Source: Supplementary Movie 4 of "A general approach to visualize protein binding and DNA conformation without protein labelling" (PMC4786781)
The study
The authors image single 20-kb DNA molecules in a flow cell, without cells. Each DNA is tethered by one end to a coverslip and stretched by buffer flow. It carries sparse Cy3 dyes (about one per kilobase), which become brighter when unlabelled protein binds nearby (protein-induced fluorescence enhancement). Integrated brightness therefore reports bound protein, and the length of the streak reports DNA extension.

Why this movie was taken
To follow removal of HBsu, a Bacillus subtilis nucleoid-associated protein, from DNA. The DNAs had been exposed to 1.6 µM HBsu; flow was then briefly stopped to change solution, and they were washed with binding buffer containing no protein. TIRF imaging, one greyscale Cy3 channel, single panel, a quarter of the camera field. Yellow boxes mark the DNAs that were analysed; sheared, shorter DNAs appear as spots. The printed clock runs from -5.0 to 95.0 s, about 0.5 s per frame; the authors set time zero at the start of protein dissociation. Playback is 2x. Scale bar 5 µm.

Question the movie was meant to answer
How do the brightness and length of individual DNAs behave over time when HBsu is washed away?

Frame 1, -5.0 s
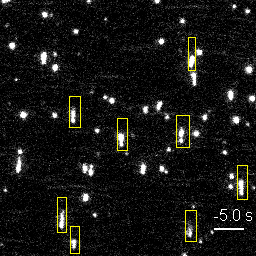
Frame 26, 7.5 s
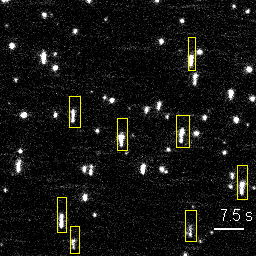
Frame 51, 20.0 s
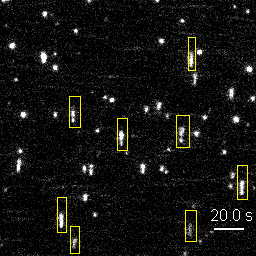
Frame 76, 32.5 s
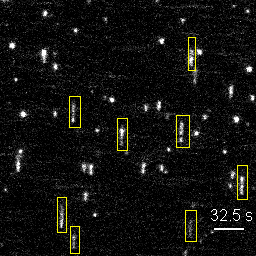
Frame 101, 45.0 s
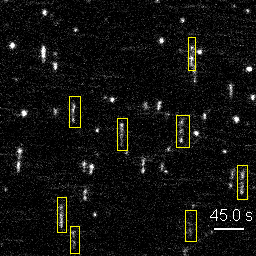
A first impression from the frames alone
The same DNA length occurs at two protein loads: DNAs shorten, then lengthen, while brightness only falls. Seen: free ends retract from a mean of about 2.8 µm at 0.5 s to about 2.3 µm at 9-13 s, pass about 2.6 µm again at 20 s and reach about 4 µm by 45 s, with tethers fixed and integrated brightness falling throughout after about 2 s. About 2.6 µm therefore occurs at above 90% and again at about 70% brightness. Known: HU-family proteins can bend DNA at low coverage and stiffen it at high coverage. Inference: dense HBsu thins into sparse bending dimers, so shape depends on spacing or binding mode as well as amount. The authors may already describe this. A brief dip in flow could add to the early shortening.

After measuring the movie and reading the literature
Washed DNA first shrinks, then stretches out
As a bacterial DNA-packing protein is washed off, all eight marked DNAs first get shorter and then longer while their brightness falls; this is real, but the source paper already reports, plots and models it.

When HBsu is washed off, all eight boxed DNAs first contract and then extend while their brightness falls. Their mean length is 2.79 µm at 1-3 s, 2.28 µm at 11-13 s, 2.66 µm again at 21-25 s and 4.39 µm at the end; brightness at those times is 1.00, 0.79, 0.70 and 0.47. A length of 2.66 µm therefore occurs at 96% and again at 70% brightness. The shortening is present in 8 of 8 DNAs at four edge thresholds and after clipping bright pixels, and only free ends move. Six of six unboxed streaks shorten too, two of them by a pixel or less, and one never lengthens past its start.

Some measurements cut the other way. Brightness does not only fall: one DNA in eight brightens near 50 s, after the window the reader gave. Early pixels saturate and nothing here is corrected for bleaching, so brightness is not a calibrated protein count. The DNAs lengthen before time zero without brightening much, and they end longer than the same boxes before protein in Movie 3. Flow was probably still recovering, and may differ between recordings. There is no flow record.

The likely biology is two binding modes: dense HBsu forms an extended filament, sparse HBsu bends and compacts DNA. Washing removes the weakly held dense layer first, so DNA passes through a compact state before it is bare. Binding runs the same path in reverse in 8 of 8 boxes in Movie 3, while Spo0J movies show only shortening (wild type) or no change (R82A). The molecular step itself is not visible; it is the authors' model. A flow dip as the main cause is unlikely because, in the paper's figures, DNA loaded with 40 nM HBsu lengthens steadily through the wash and R82A-coated DNA does not shorten. Flow does matter to the size of the effect: at 200 µl/min the dip from 400 nM is slight. Bleaching is too slow to explain the early dimming.

None of this is new. The paper describes re-compaction then re-extension, citing this movie, and contrasts it with one-phase behaviour at low concentration. Figure 4 plots it at four concentrations. Earlier HU work has the same flexible-then-stiff pattern. A difference between binding and unbinding paths on the same molecules cannot be trusted from these display-scaled movies. The finding is true, already explained, and the movie's intended message.

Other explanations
(1) Flow dip after the restart causes the shortening, about 5% as main cause. For: lengthening before time zero at flat brightness; the same boxes end longer (4.39 µm) than before protein in Movie 3 (3.55 µm), so flow may differ between recordings, and some of the late lengthening may be flow. Against: 40 nM DNA lengthens monotonically in the same wash; R82A-coated DNA shows no dip. Not directly tested for this recording. 
(2) Threshold or saturation artefact, below 2%. Against: second moment agrees; drop persists in 8 of 8 at four thresholds and with clipping. 
(3) Photobleaching explains the dimming, about 3% as main cause. Against: protein-free Cy3-DNA keeps about 0.88 of its signal after 70 s (Supplementary Fig. 6; half-life at least 300 s), while these DNAs are at 0.70 by 21-25 s. My traces are not bleach-corrected, so late values are too low. 
(4) The short state is bridging or looping rather than bending, about 10%; the movie cannot separate them, and the two-mode account is largely unaffected.

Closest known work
PMC4786781 (source paper; opened): same observation, same movie, same explanation; nothing is left as new. PMC3783175 (opened by passages): E. coli HU by AFM; summarises single-molecule work in which HU makes DNA flexible at low and stiff at high concentration, and finds stiffening then loss of stiffness over hours. Same: two mechanical regimes. Differs: AFM, incubation rather than washing, no live readout of bound protein. References 18-20 and 29 of the source are cited for bimodal HU/HBsu binding; not opened.

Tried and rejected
Stage drift (tether ends fixed); duplicated frames (none); threshold choice and clipping (drop stays in 8 of 8); bleaching (too slow); flow dip (argued against by Figs 4 and 1c, not measured here). Hysteresis between Movies 3 and 4 was plotted and rejected: 8-bit, saturated, not bleach-corrected, and the protein-free lengths differ between recordings. The brightening of one DNA near 50 s (1 of 8) was noted, not pursued.

